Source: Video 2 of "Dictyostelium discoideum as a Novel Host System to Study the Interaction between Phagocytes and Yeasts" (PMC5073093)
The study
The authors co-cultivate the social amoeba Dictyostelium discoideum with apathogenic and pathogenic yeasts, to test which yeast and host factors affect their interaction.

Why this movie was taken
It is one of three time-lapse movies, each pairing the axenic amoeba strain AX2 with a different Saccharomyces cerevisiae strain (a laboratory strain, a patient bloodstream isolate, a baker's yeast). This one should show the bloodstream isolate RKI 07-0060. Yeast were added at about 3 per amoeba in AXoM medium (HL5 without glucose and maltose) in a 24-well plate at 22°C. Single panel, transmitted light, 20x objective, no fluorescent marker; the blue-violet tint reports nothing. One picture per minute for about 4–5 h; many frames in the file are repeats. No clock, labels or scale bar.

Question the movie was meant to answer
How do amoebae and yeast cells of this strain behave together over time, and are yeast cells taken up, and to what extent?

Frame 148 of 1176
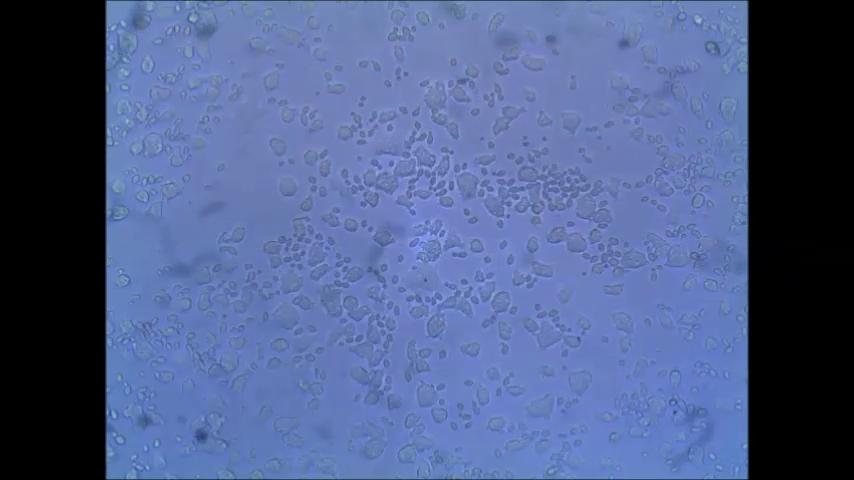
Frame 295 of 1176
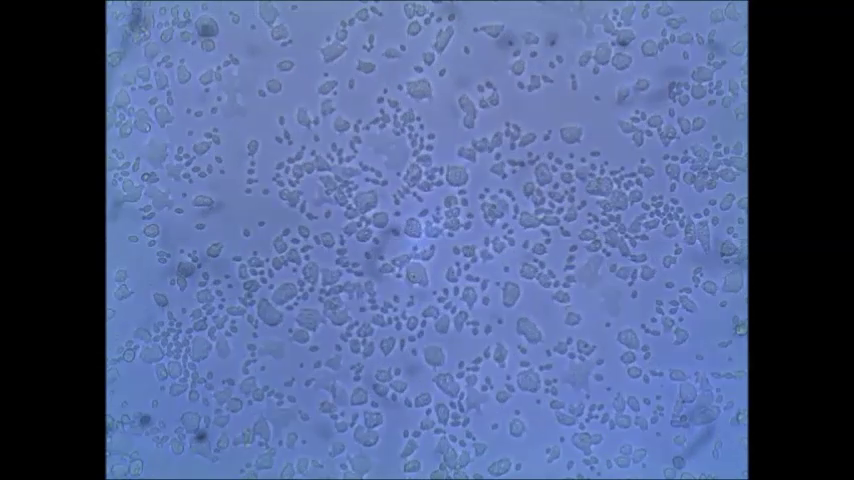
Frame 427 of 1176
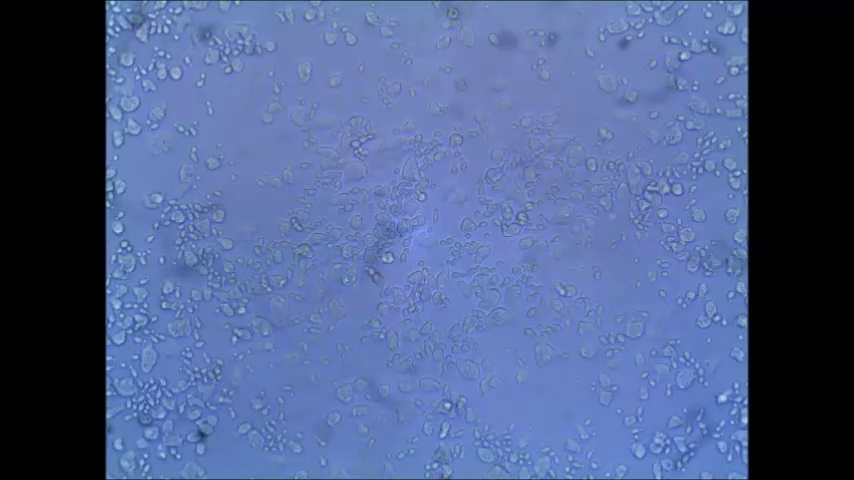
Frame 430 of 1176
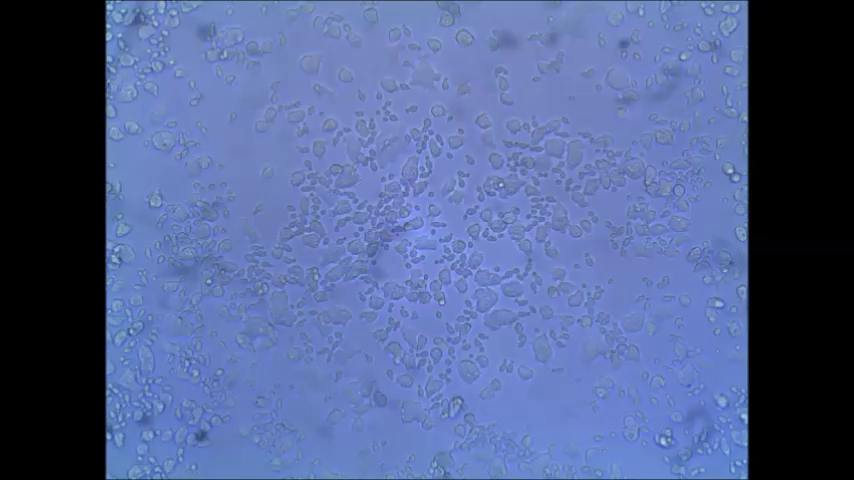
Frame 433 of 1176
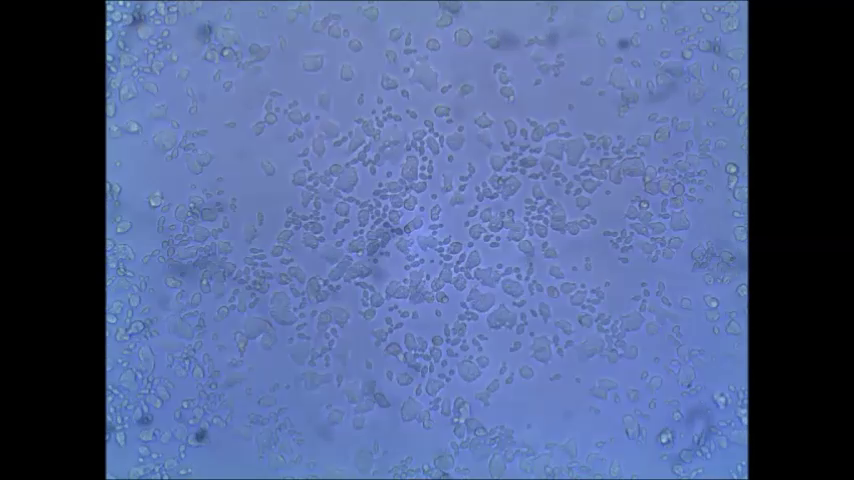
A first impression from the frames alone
The yeast increase has two phases: a fast rise, then a near-plateau that budding alone does not easily explain. Rough counts in the notes give nearly 60 free yeast at ten minutes, about 135 at 80 minutes, and only about 190 near 4.9 h. The early step more than doubles the count in 70 minutes. Budding yeast at 22 °C without added glucose or maltose would be expected to grow more slowly than that. The later step, about 1.4-fold in some 3.5 h, is modest although pairs and chains are common. This weakens the summary's view that budding explains much of the threefold rise. Settling or inflow probably dominates longer than ten minutes. The late slowdown could be slow growth, movement out of the area, or real uptake cancelling growth, so substantial uptake could be hidden here. Buds counted as cells in the sharper early views could also inflate the first step.

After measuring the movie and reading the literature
Early yeast rise is probably mostly settling
In one movie, free yeast in view increase quickly for about the first 45-60 minutes, probably because cells are still sinking onto the well floor, and then much more slowly, at a pace that budding could explain.

What would decide the cause, a yeast-only well or labelled starting yeast, is not available, and the pattern does not repeat in the paper's two other movies. So this is a statement about one movie.

The first reader saw yeast rise quickly, then slowly, and doubted that budding explained the quick part. The shape is there but the numbers need replacing. A detector checked on held-out frames found 209 of 249 labelled yeast, and I corrected six frames by eye, unblinded. The central area holds about 145 free yeast at seven minutes, not sixty, then about 245 at 43, 265 at 80 and 380 at 295 minutes. The early step is about 1.6 to 1.8-fold, not more than twofold. In 38 pictures matched for focus, uncorrected counts rise until about an hour and then are flat; the two-slope fit beats a single exponential only modestly. The late 1.4-fold growth therefore depends on my corrections and on the last hour.

Are the early extra yeast born or delivered? I counted whole yeast that appear in blank ground, over 12 pixels from any earlier object, and stay. Before about 48 minutes there were 18, against 5 in the time-reversed control, in 31 transitions. Later there were 2 against 3 in 34. The early excess holds with focus rising or falling. It weakens at other distance rules: 9 against 2 at 15 pixels, and a non-significant 28 against 18 at 10 pixels. Appearance is what is seen. That the cells sank from above is inferred.

The inference is reasonable. Yeast were pipetted in suspension into a 600 ul well, a Stokes estimate clears such a column in about fifty minutes, and the break lies near three yeast per amoeba by a rough count. The corrected early rise would need division in under fifty minutes, while this strain in this medium at 30 C needs about two hours or more (Fig. 3C). Bulk drift is small, but sideways gathering is not excluded, and landings account only loosely for the rise. I put settling at about 70%.

The slow phase fits slow budding, with a doubling time near seven hours, but uptake and under-counting in clumps could shape it too. Hidden uptake cannot be judged here; Figs 3D and 4D leave room for it.

The supplement reports that yeast number rose in M2 and calls it growth, without settling. The correction matters to anyone taking rates from this movie; the mechanism is ordinary.

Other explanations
1. Budding alone at one constant rate: about 5%. Against: Fig. 3C growth at the warmer 30 C is too slow for the early step, and cells appear far from any parent. For: the single exponential fits the focus-matched counts only slightly worse (BIC 235.8 vs 231.7).
2. Focus change making most of the early step: about 10%. For: focus contrast climbs through the first hour and a first classifier simply followed focus. Against: focus-matched counts still rise and landings exceed the reverse control in both focus directions.
3. Lateral gathering or inflow as main cause: about 15%. Bulk shift is at most ~0.6 px/min, but cells moving >12 px in a minute or convergence from the uncountable edges is not excluded.
4. Late slowing from uptake cancelling growth: cannot tell. Flask uptake of this strain is ~58% at 4 h (Fig. 3D) and CFU with amoebae at 24 h are ~58% of those without, not significant (Fig. 4D). Slow growth at 22 C and under-counting of late clumps give the same curve.
5. Buds inflating the early count: unlikely; early tiles are mostly single cells and pairs are commoner late (by eye), with no budding index measured.

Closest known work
Nearest: PMC5073093 (source, opened). Same movie and same rise, called growth; no rate and no settling phase. What is left as new is a time course with an early fast phase that growth does not easily explain.
PMC3012653 (passages opened): Stokes settling in culture wells determines when particles reach cells. Same physics; particles rather than yeast.
PMC3316538 (passages opened): macrophage-Candida assay that separates uptake from extracellular yeast multiplication. Same growth/uptake confound; the passages read do not treat gradual settling as an addition to counts.
PMC9589029, PMC4238376 (search abstracts only): live video of fungal phagocytosis by macrophages.

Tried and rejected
First classifier followed focus and missed late yeast (9 of 35 at frame 1105); its apparent late decline was discarded. One run gave no output. A crude blob landing test without the classifier gave, in M2, 22 arrivals vs 8 departures in the first 20 min, but only 5 vs 3 from 20-60 min and a false 19 vs 4 at 100-120 min around the refocus; in M1 and M3 no clear early excess. The 10-px landing rule gave no significant excess (28 vs 18). Whole-field counting was not usable because the edges focus differently.

